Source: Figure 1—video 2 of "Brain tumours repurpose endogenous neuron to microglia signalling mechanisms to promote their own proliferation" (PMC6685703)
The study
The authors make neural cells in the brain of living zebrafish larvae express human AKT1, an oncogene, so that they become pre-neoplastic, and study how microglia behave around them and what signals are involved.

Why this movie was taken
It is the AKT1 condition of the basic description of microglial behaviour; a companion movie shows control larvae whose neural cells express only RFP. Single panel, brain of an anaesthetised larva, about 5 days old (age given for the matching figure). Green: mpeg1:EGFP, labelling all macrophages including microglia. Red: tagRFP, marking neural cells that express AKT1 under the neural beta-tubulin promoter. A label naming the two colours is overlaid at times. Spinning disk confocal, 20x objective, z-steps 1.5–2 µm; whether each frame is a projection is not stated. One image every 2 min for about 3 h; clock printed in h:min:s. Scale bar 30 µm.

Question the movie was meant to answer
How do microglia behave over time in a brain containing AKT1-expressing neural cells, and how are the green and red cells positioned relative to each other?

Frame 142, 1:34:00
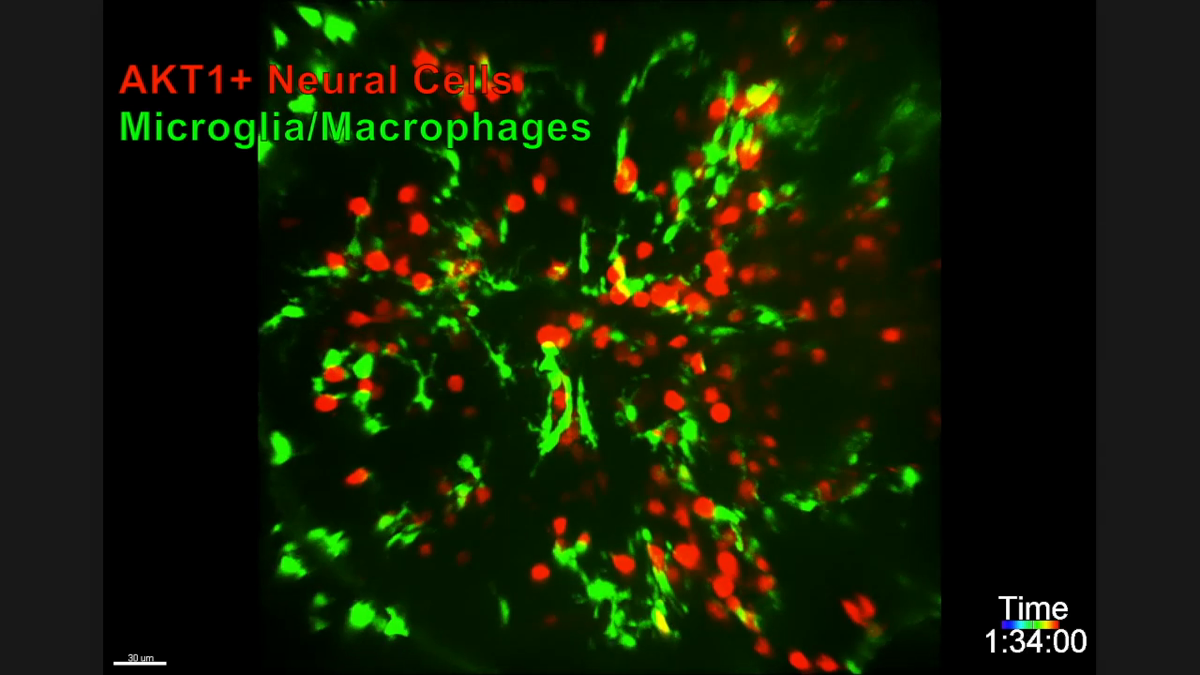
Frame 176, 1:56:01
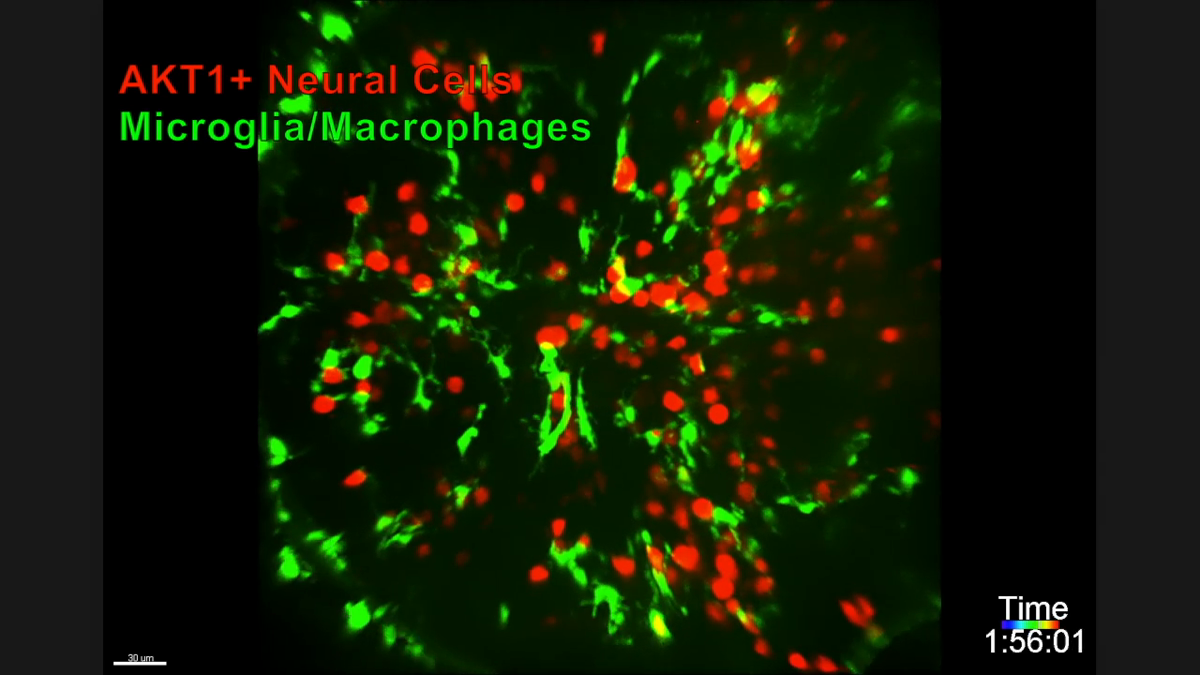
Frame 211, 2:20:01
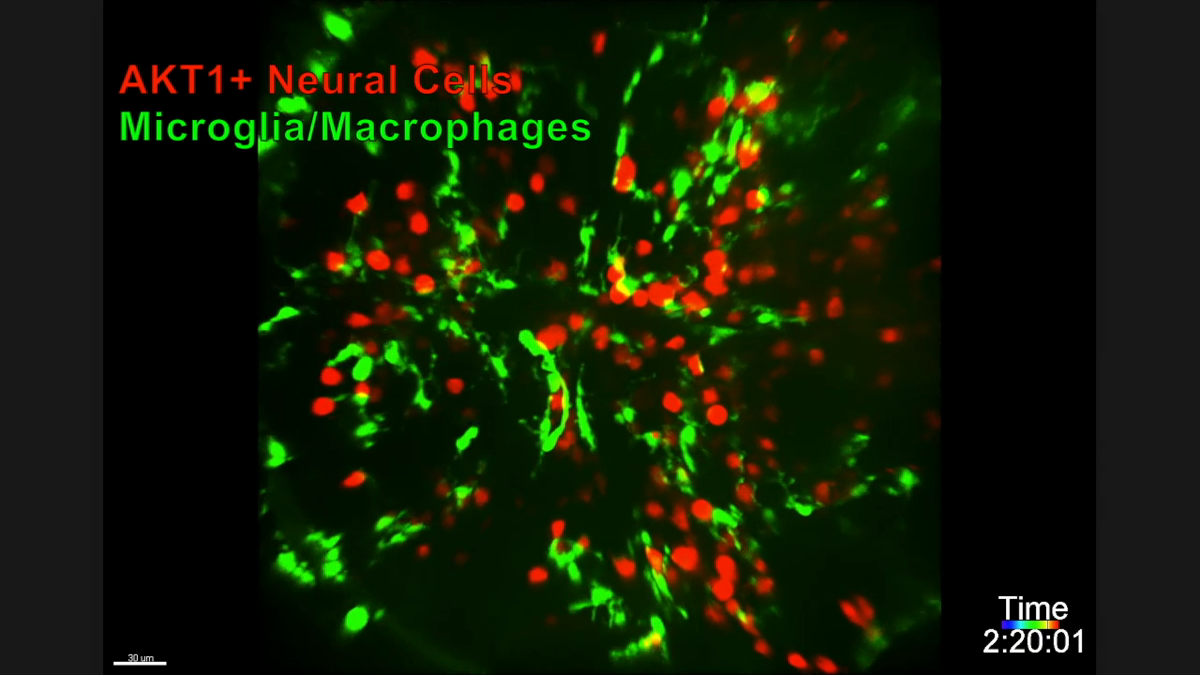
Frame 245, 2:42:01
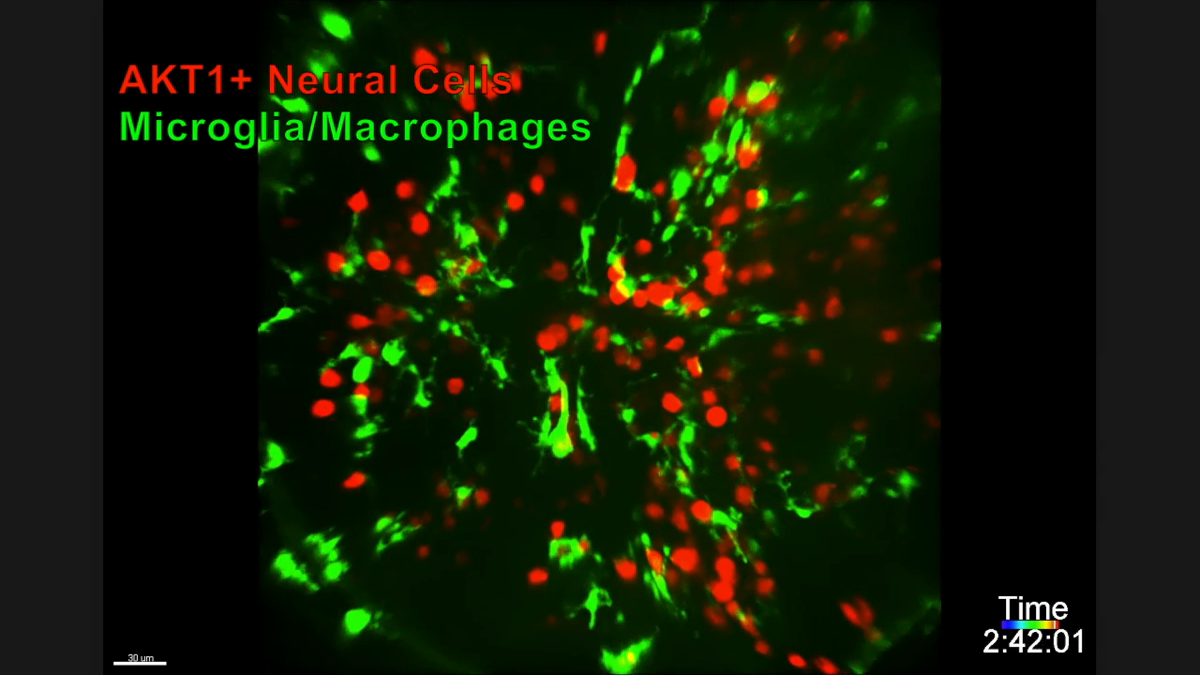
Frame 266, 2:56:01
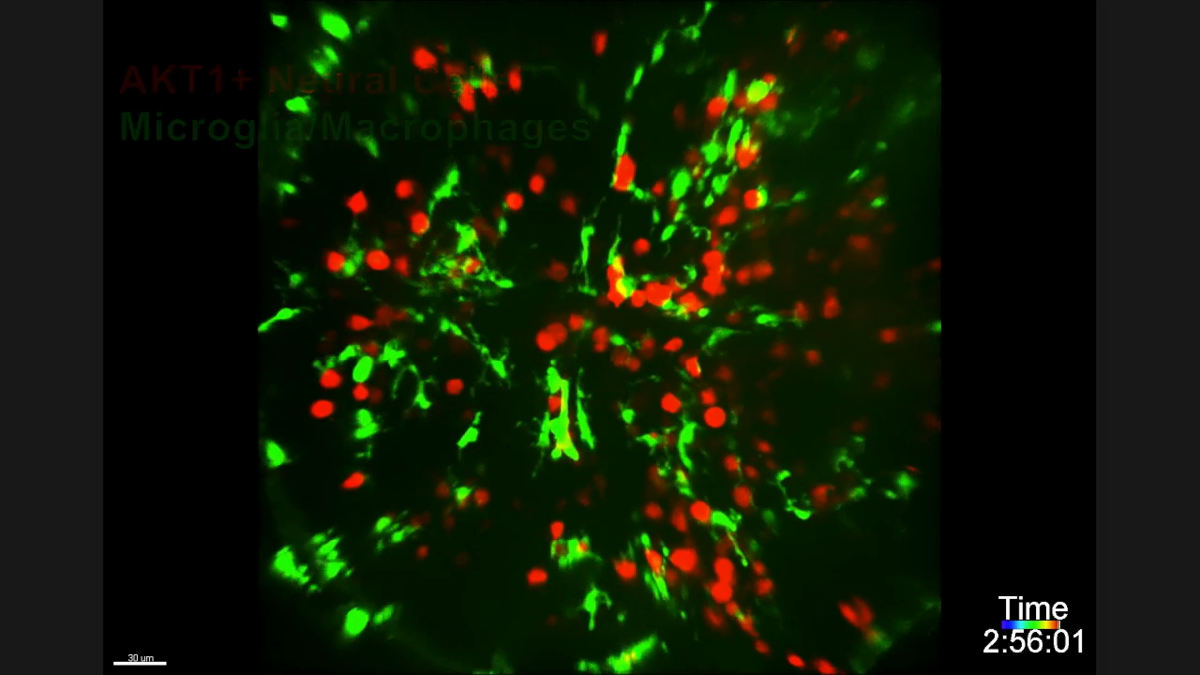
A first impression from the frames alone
A migrating mpeg1-positive cell carries a tagRFP body, which then dims. Seen: the cell throws out a long arm at about 2:18, crawls into it, and the tagRFP body within its outline travels with it for about 24 µm before the cell stops and the body dims by roughly a quarter. Shared movement is hard to explain by stacking in depth. Inference: internalised AKT1-cell material is transported and possibly digested. The uptake predates the movie, so AKT1 cells were sometimes eaten, although earlier work reported no phagocytosis. The cell may be a macrophage carrying material away rather than resident microglia.

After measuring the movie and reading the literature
Brain macrophage carries piece of oncogene-expressing cell
In one zebrafish larva with cancer-primed nerve cells, one macrophage carried a compact red body, probably a swallowed primed cell or piece of one, about 24 µm, and a second primed cell dimmed as another macrophage wrapped it, although the authors' earlier paper says no such eating was seen.

What cannot be tested comes first. There are no depth sections, no death or acid marker, no microglia-specific label and no second AKT1 larva. The claim is therefore limited to two events in one animal.

Near the lower edge of the field, a green macrophage-lineage cell holds a bright red body. For over two hours it barely moves. The body starts as a spindle about 20 µm long, as bright as neighbouring oncogene-construct cells, with a red tip beyond the green. Over two hours it shortens to about 13 µm and the tip becomes covered. At about 2:18 the green cell sends out an arm, stretches to about 43 µm and crawls into it. The red body turns the corner with it, and both travel about 24 µm. Nearby red cells stay put. Green drops where the body sits in the thin arm, and the rest of the cell shows only bleed-through red. Uptake and carriage are the best reading.

Digestion is much less certain. Red loss before the move matches the surrounding field. After the stop the body loses about 43% and the field about 8%. But the carrier's green also loses brightness and edge sharpness near the end, so part of that loss may be focus. For a few minutes just after the stop red falls while green is steady, which favours real loss without proving it.

The second event is in video 3: one of three similar red cells dims to about half while a green cell closes around it. It is a magnified view of this same larva. The paper prints it as wrapping in Figure 1D. Dimming starts before closure, so this may be clearance of a dying cell.

The control does not settle specificity. A tolerant search gave 6 of 64 moving tracks in main and 1 of 38 in control, but most looked like tracking swaps in crowded tissue, and it ranked the true event second. No AKT1-specific excess is claimed.

The source paper does not describe uptake in the passages and Figures 1, 3, 4 and 5 examined. Its predecessor states that AKT1 cells were not phagocytosed. Zebrafish macrophages are known to eat oncogene-expressing skin cells, and brain microglia eat some grafted cells. What remains new is two likely examples in a system reported to have none. This need not conflict with microglia promoting growth overall. Orthogonal sections of the raw stacks would decide it.

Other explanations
1. Chance overlap in depth: about 3%. For: no z data. Against: locked movement around a turn and along a new arm while nearby red cells stayed put.
2. Carrier itself expresses tagRFP: about 6%. For: plasmid expression can be ectopic (inference). Against: red outside the body is 30-37, bleed-through level.
3. Autofluorescent inclusion or bleed-through: about 5%. Against: the body is as bright as tagRFP cells and equally green cells nearby show no red.
4. Live cell dragged or tightly wrapped, not internalised: about 11%. For: red tip outside early; the authors describe wrapping; no sections. Against: shrinkage to small spots.
5. The late dimming is focus, depth or bleaching rather than digestion: about 50% for the dimming alone. For: earlier loss matches the field; late loss of green near-saturation and edge sharpness. Against: red falls 22% at 156-162 min with green steady, and overall much more than green.

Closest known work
Nearest: PMC5821457 (opened): same group, NBT-AKT1 larval brain, 8 h at 8 dpf; explicitly reports no phagocytosis of AKT1 cells. Same system, opposite statement.
PMC3001901 (opened): zebrafish skin HRASG12V cells; macrophages engulf whole transformed cells. Same kind of event, different tissue and oncogene.
PMC5124743 (opened): zebrafish brain xenografts; U87/U251 cells not engulfed, HT1080 cells engulfed, engulfment counted as an interaction.
PMC11524473 (opened): developmental zebrafish microglia hold debris in vacuoles; no oncogene.
PMC4553390 and PMC9674339 (search openings only): zebrafish microglia engulf dying neurons; could explain this event.
Left as new: one likely uptake and transport, plus one wrapping with dimming, in one larva of the system reported to lack phagocytosis.

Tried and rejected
First moving-body search: largest main hit (17.1 µm) was a red cell in a warping field; it lost the known event at 142 min; control maximum 9.5 µm.
Second, more tolerant search: 6 of 64 green-associated tracks in main moved over 10 µm relative to neighbours, and 1 of 38 in control. The known event ranks only second (12.6 µm, late part). I viewed the region of the other main hits except their finest steps: crowded, largely stationary red cells with no visible carried body, so probably identity swaps. The control hit (13.8 µm) vanishes at a lower threshold (0 of 46) and shows a green-yellow microglia changing shape among stationary red cells; a swap is likely but not certain. So the search is not selective, and neither absence in control nor an AKT1-specific excess is shown.
A control yellow spot is a microglia arriving over a red cell that stays put.
Body dimming throughout as digestion: rejected, early loss matches the field.
In a check the main tracker's first reading and its frame 243 jump are not used.

